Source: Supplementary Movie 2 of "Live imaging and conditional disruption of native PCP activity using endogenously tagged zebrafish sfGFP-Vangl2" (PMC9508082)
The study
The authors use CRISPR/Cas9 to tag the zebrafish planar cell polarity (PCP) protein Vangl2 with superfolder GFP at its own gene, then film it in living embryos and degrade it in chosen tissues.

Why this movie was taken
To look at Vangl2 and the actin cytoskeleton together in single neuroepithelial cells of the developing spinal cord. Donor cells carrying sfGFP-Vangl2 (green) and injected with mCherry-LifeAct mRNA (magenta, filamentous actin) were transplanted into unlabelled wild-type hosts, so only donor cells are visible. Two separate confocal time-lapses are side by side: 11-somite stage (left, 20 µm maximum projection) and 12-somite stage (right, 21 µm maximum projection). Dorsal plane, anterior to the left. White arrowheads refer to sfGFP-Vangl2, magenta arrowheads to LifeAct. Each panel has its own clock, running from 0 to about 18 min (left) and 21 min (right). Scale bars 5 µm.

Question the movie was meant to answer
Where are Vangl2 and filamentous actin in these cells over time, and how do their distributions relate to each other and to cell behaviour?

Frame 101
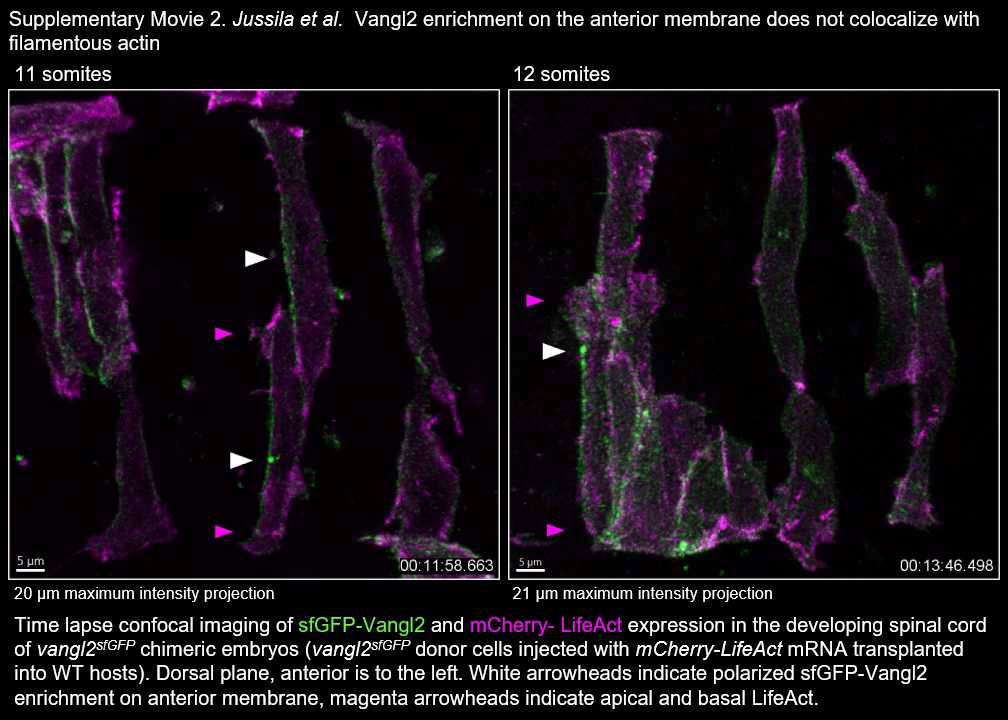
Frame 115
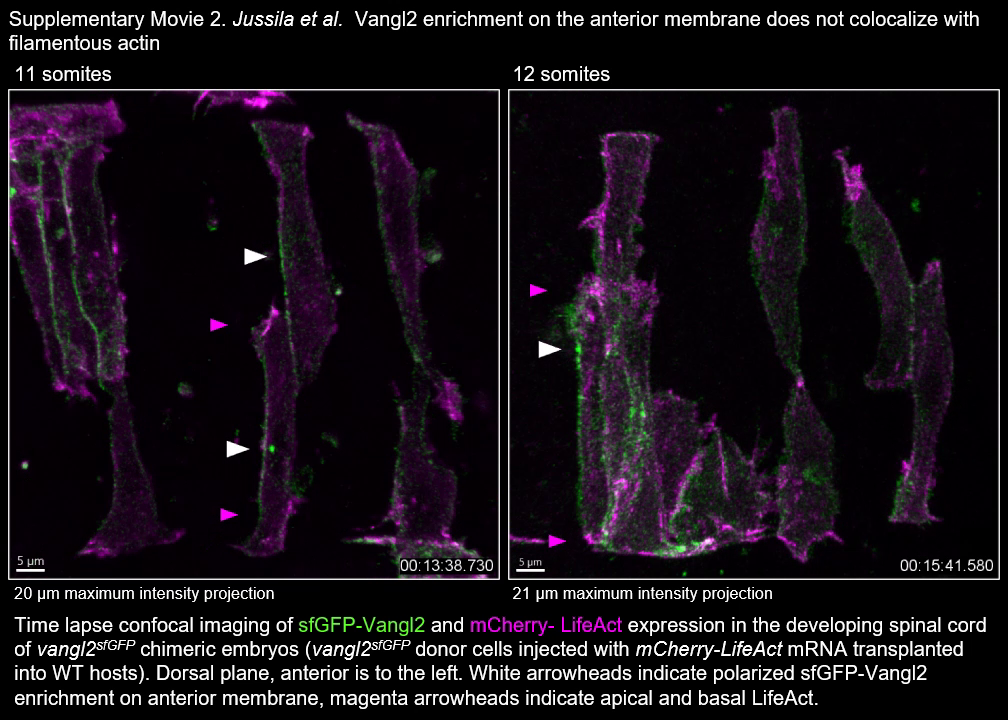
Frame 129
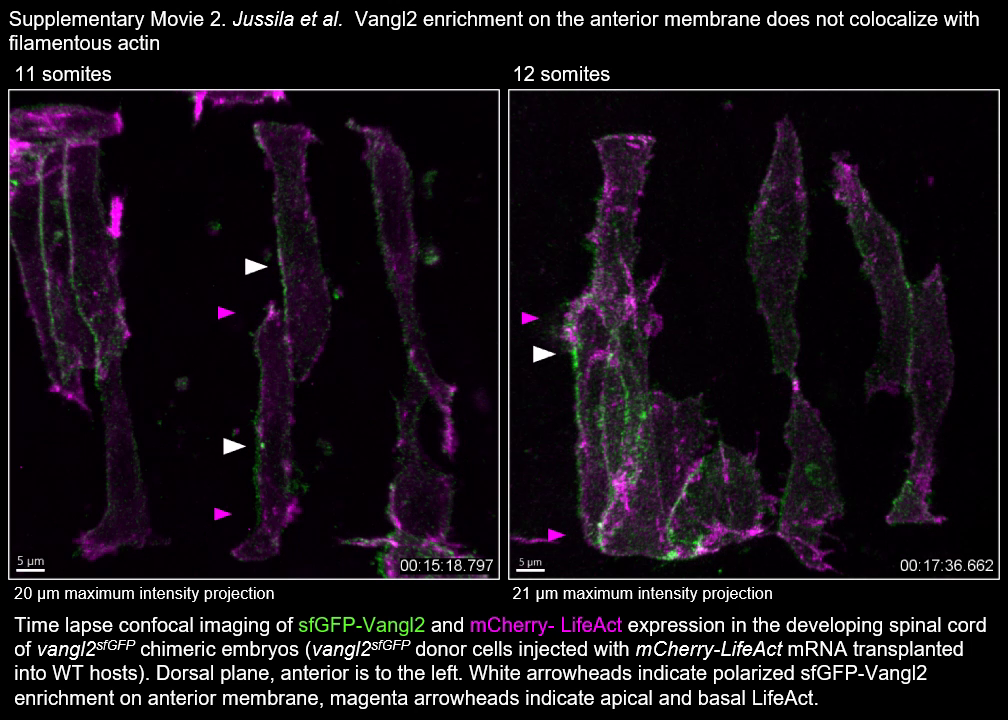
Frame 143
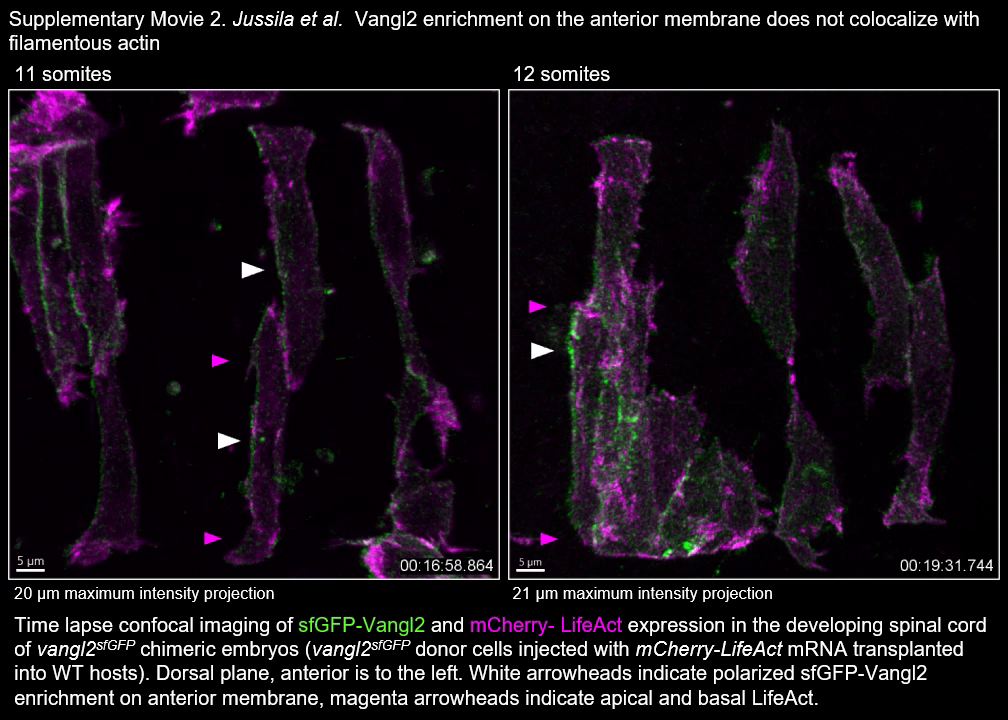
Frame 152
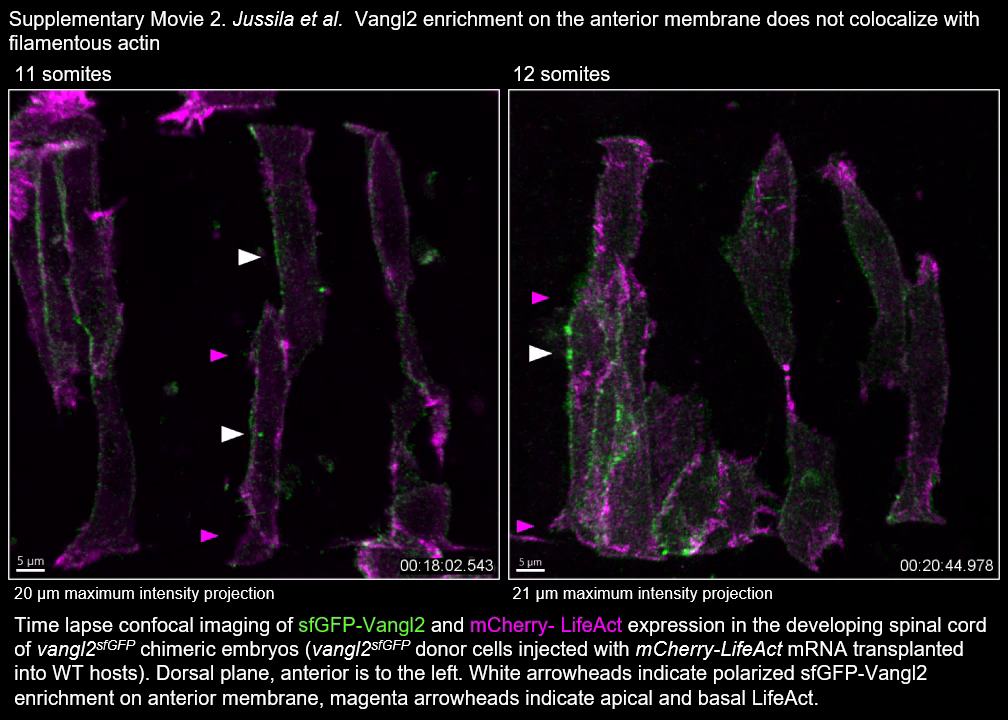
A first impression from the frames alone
A single bright Vangl2 punctum leaves the anterior edge and stays about 1.5 µm inside while a thin Vangl2 line remains on the membrane. Seen: the punctum sits at the anterior edge until about frame 101. It is then inside the edge at frames 108-121, dims and lies close to the edge around frame 129, and is about 1.4-1.5 µm inside at frames 143-152. A continuous anterior Vangl2 line passes it and no lasting LifeAct focus joins it. Known: PCP proteins are removed from membrane clusters by endocytosis in other epithelia. Inference: this may be bulk removal of a mature Vangl2 cluster that leaves the polarised side intact, so the side could outlast the cluster. The approach to the edge at frame 129 could be failed recycling, a folded edge or movement in depth.

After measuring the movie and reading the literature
A polarity-protein cluster appears to sink into a cell
In one zebrafish spinal-cord cell a bright cluster of the polarity protein Vangl2 shrinks to a dot, shifts about 1.5 µm inward from the front edge and fades by more than half in about five minutes while a thin line of the protein stays on the edge; the flattened images cannot show whether the dot really entered the cell.

Vangl2 gathers in bright clusters on the anterior side of neuroepithelial cells. How a cluster ends is unclear: fly work finds core-protein puncta highly stable, yet links Vang clustering to endocytosis.

What decides this case cannot be tested here. The movie is a 20 µm maximum projection with no depth, membrane marker or endosome marker, so no pixel measurement can show that the spot crossed the membrane.

What is seen is one event in one cell. The reader's 45 frames are seven independent stacks about 51 s apart. Relative to the anterior Vangl2 line, the spot lies at 0-0.3 µm (stacks 94-101), then 0.7, 1.3, 1.1, 0.6, 1.3, 1.7 and 1.5 µm inside. It is a detached spot in six of those seven. The line beside it persists. The spot loses 61% of its signal by stack 143, against 14-20% in reference structures, then rises slightly. It drifts about 4 µm apically while debris stays put. Earlier, a 4-5.7 µm patch compacted, stuck out about 1.3 µm beyond the edge at stack 87, and returned.

Several results count against uptake. At stack 37 part of the same patch loops inside the edge and is back on it one stack later. The spot comes back to 0.6 µm at 129. In the separate 12-somite recording a spot does separate from the anterior patch for three stacks, detached in two, but it fades only 23% before being lost; my first reading of stronger fading was a tracking error. A Movie 1 candidate fails the detachment test in all three stacks. The three single-plane panels of Movies 3 and 4, the only depth-resolved data, contain no sustained detached interior spot, though faint ones could be missed. A large Vangl2 protrusion in Movie 4 disappears with no interior spot seen.

I put uptake by the same cell at 42%, surface sliding or folding at 38%, and material left with a host neighbour at 15%. The cause is untested. The paper's Rab5c/Rab7 data at gastrulation make uptake plausible, no more.

The authors do not describe the event. They call enrichment persistent and dynamic and discuss endocytosis only in dividing cells. The figures I opened, Fig. 2 and Supplementary Fig. 3, are stills. The nearest opened paper is PMC4440771, on Prickle-driven Vang endocytosis in fly wing; zebrafish Vangl2 at retracting filopodium tips is PMC4798406. What would be new is one endogenous vertebrate Vangl2 cluster followed off its membrane, a new case of a known process. Slice-by-slice inspection of the original stack would settle it.

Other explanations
1. The cluster stays on the surface and slides or folds to the upper or lower face, or the cell rolls: 38%. For: cell about 6 µm wide, so a surface spot could project 1.5 µm inside (inference from geometry); the loop at stack 37 goes in and comes back; near approach at 129; signal recovers slightly at 150. Fading could be dispersal or depth. Against: only the spot moves while the line stays; sustained about 5 min; apical drift.

2. Material left outside or taken up by an unlabelled host neighbour (shed tip, trans-endocytosis), then lying over or under the donor cell: 15%. For: rod 1.3 µm outside at 87 with little LifeAct; hosts are invisible. Against: it rejoins the edge at 94-101; authors saw no significant trans-endocytosis, but in dividing cells.

3. Display, drift, bleaching or unrelated spot: 5%. Against: continuous track; controls fall far less. Stronger in the right panel, where donor cells overlap and the spike at 42-48 could be partly a scan-motion streak.

'Failed recycling' at 129 rests on one stack and is not supported.

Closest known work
Nearest, opened: PMC4440771 (passages). Fly wing: Prickle promotes clustering and endocytosis of Vang-Fmi. Same: clustered Vang linked to endocytosis. Differs: fly, mainly Prickle overexpression, vesicle counts, no single cluster seen followed off the membrane in the passages read.
PMC3094756 (passages): Fmi internalises by Dynamin/Rab5, but Fmi and Fz in puncta are highly stable; wholesale loss of a mature punctum would contrast.
PMC4798406 (passages): zebrafish motor neurons; GFP-Vangl2 enriches at filopodium tips just before retraction (11/84 filopodia), plus putative cytoplasmic vesicles. Same: bright Vangl2 on a withdrawn protrusion. Differs: exogenous, neurons, no cluster tracked inward.
PMC9508082 (source, opened).
PMC6115189 (keyword search only, one reference matched): Xenopus junctional PCP turnover.
Abstract openings only: PMC7857726, PMC6370945, PMC5177602, PMC6086664, PMC8024337, PMC10764289.
Left as new: following one endogenous Vangl2 cluster from the anterior side of a vertebrate neuroepithelial cell to an apparently internal position, in 1 cell.

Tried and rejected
Corrected from my first submission: the right-panel track was mislinked onto another membrane line (a check box missed the edge); the claimed fading 216 → 89 and vanishing was wrong. A check replaces it. Movie 1 candidate withdrawn after failing the detachment test. First edge estimator discarded for a check. Arrowhead finder crashed. Scale corrected from 5/32 to 5/29. Debris-ball intensity not used as bleaching control because the cell entered the box. Detachment detector checked on the known spot before trusting its nulls: 6 of 7 left stacks pass, but pixel size differs between movies and its threshold could miss faint spots. Movie 4's large protrusion cluster vanishes with no interior spot seen, which speaks against uptake being the usual fate.

